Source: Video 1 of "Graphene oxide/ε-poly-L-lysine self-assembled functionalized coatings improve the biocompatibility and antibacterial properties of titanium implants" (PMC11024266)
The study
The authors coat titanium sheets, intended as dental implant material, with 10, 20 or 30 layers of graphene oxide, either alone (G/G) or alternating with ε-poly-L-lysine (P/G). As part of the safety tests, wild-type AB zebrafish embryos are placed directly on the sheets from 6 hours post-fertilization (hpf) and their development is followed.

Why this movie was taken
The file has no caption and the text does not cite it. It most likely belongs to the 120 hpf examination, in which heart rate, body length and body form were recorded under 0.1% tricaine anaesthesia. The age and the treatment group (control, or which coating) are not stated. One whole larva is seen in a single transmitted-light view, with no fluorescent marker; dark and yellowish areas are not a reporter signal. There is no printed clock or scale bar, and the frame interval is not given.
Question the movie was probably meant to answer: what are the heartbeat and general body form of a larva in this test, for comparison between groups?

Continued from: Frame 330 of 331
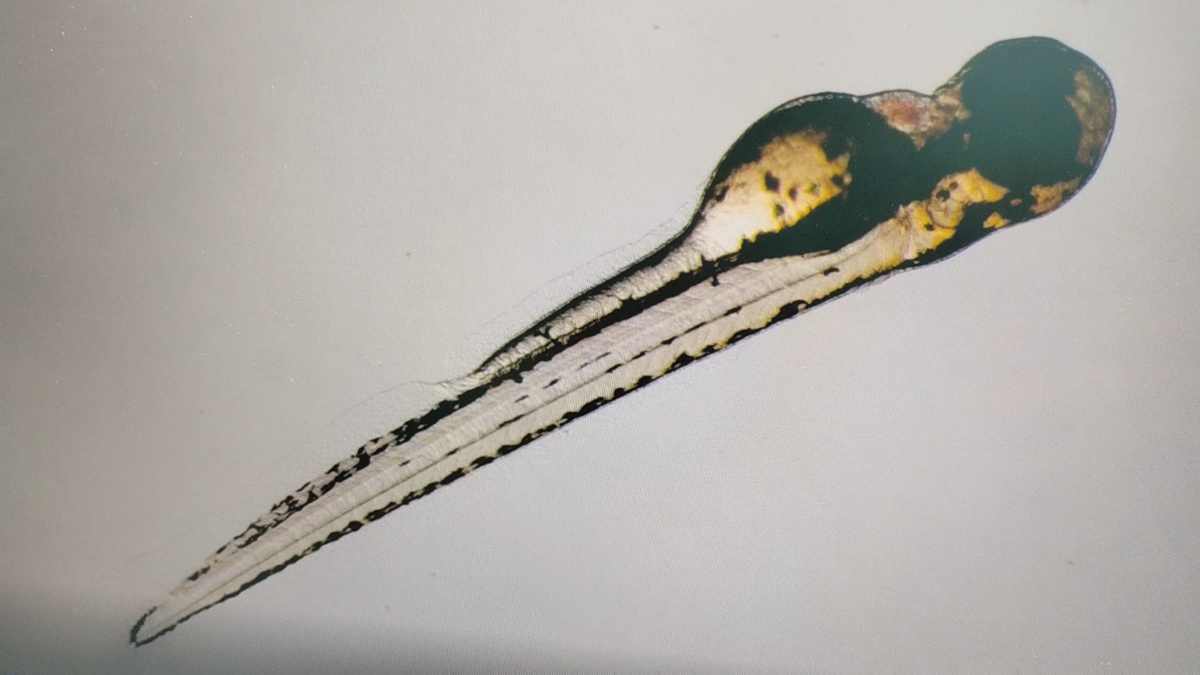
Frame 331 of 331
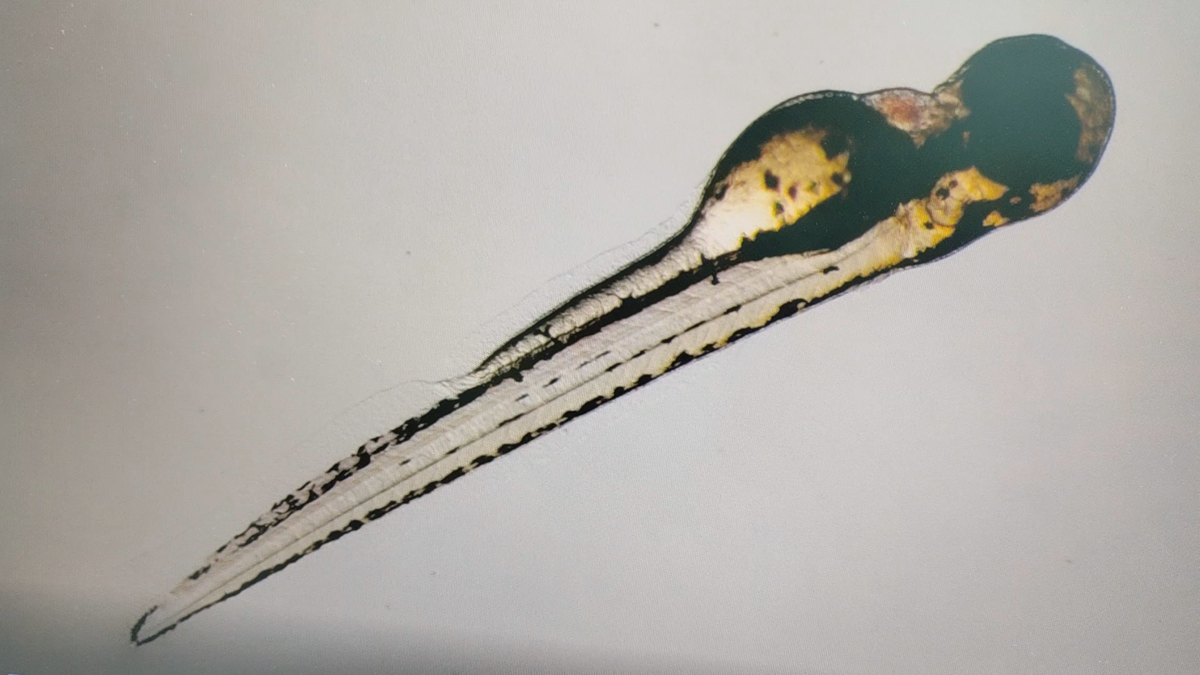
The heart ends the movie with its outer region filled, in the same picture as frame 330. Probably the ventricle is relaxed and near its fullest, before calcium release triggers the next ejection, but no valve or wall is resolved.

Over the whole movie the monitor shows only 31 separate moments of the heart, about 11 frames apart. One steady rhythm orders them well: in every picture on the filled side of the cycle the outer region holds blood, and on the other side it does not, in the first half of the movie as in the second. This supports a regular pacemaker and shows no dropped beat, but the sparse moments fit several beat lengths, so the rate stays unmeasured. The larva keeps a straight trunk and shows no obvious swelling around the heart, so body form looks largely normal. Its bulky yolk and lack of an evident inflated swim bladder still fit either a younger age or delayed yolk use. With the treatment group unknown, this animal cannot show whether a coating is safe.

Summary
The larva's heart beats throughout the movie while trunk and tail stay still, as expected if tricaine silences nerves but spares the cardiac pacemaker. In a larval heart, the atrium collects venous blood and passes it to the ventricle, which ejects it toward the gills and body. Here, red cells alternate between an outer region nearer the belly, probably ventricle, and a deeper pocket beside the yolk, probably atrium; neither walls nor valve are resolved. The outer region is full at frame 1, emptied from 3 and full again from 15. When it pales, the deep pocket is often dense (25, 150, 183, 273); when it is fullest, the deep edge is clear (48, 170, 330). The movie was apparently filmed from a monitor that renewed about every 11 frames, so the heart is seen at only 31 moments. Held pictures are not phases of the beat, and one-frame jumps are not contraction speeds. The trunk remains straight, the heart region does not swell, and the yolk stays bulky. The shift at the end moves the whole view, so it is not a twitch.

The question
The movie answers partly. Repeated filling and emptying supports a beating heart, and the 31 moments fit one steady rhythm, explaining 88% of the change in the outer region, with the same period in both halves of the movie. Regularity is therefore supported. Rate is not measured: the same moments fit beats of about 17.6 or 31 frames and shorter ones (about 8 or 7), and the frame interval is unknown. Actual frame times favour 17.6, which would be about 100 beats per minute if the camera ran at 30 frames per second. Body form is answered better: a straight trunk, ordered muscle segments, two otoliths, striped melanophores and no obvious pericardial oedema. Body length lacks a scale. With one larva of unknown age and group, no comparison between coatings is possible.

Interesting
The larva keeps a bulky yolk and shows no evident inflated swim bladder. At 120 hpf this could mean slow yolk use, cooler rearing (26 °C was estimated to delay development by almost 20 hours, PMC11889207), or blocked access to the surface, which leaves more larvae underinflated (PMC10281257); a younger larva would explain both. I am fairly sure of the yolk, less of the bladder. Staged siblings, yolk area and lipid staining would test it.

The two chambers appear to trade blood in a fixed order. If the beat lasts about 17.6 frames, the folded moments show the deep pocket filling gradually, then a quick transfer to the outer region, then ejection; with the 31-frame beat the order would run backward. The first fits atrial filling and atrial contraction better. Confidence is moderate to low; direct recording from the microscope camera at 60 frames per second or more would settle both order and rate.

No dropped beat appears: every moment falls on the expected side of the rhythm. That argues against frequent failure of conduction from atrium to ventricle under tricaine, though a single missed beat could fall between pictures. Confidence is moderate; recording both chambers with and without tricaine would test it.

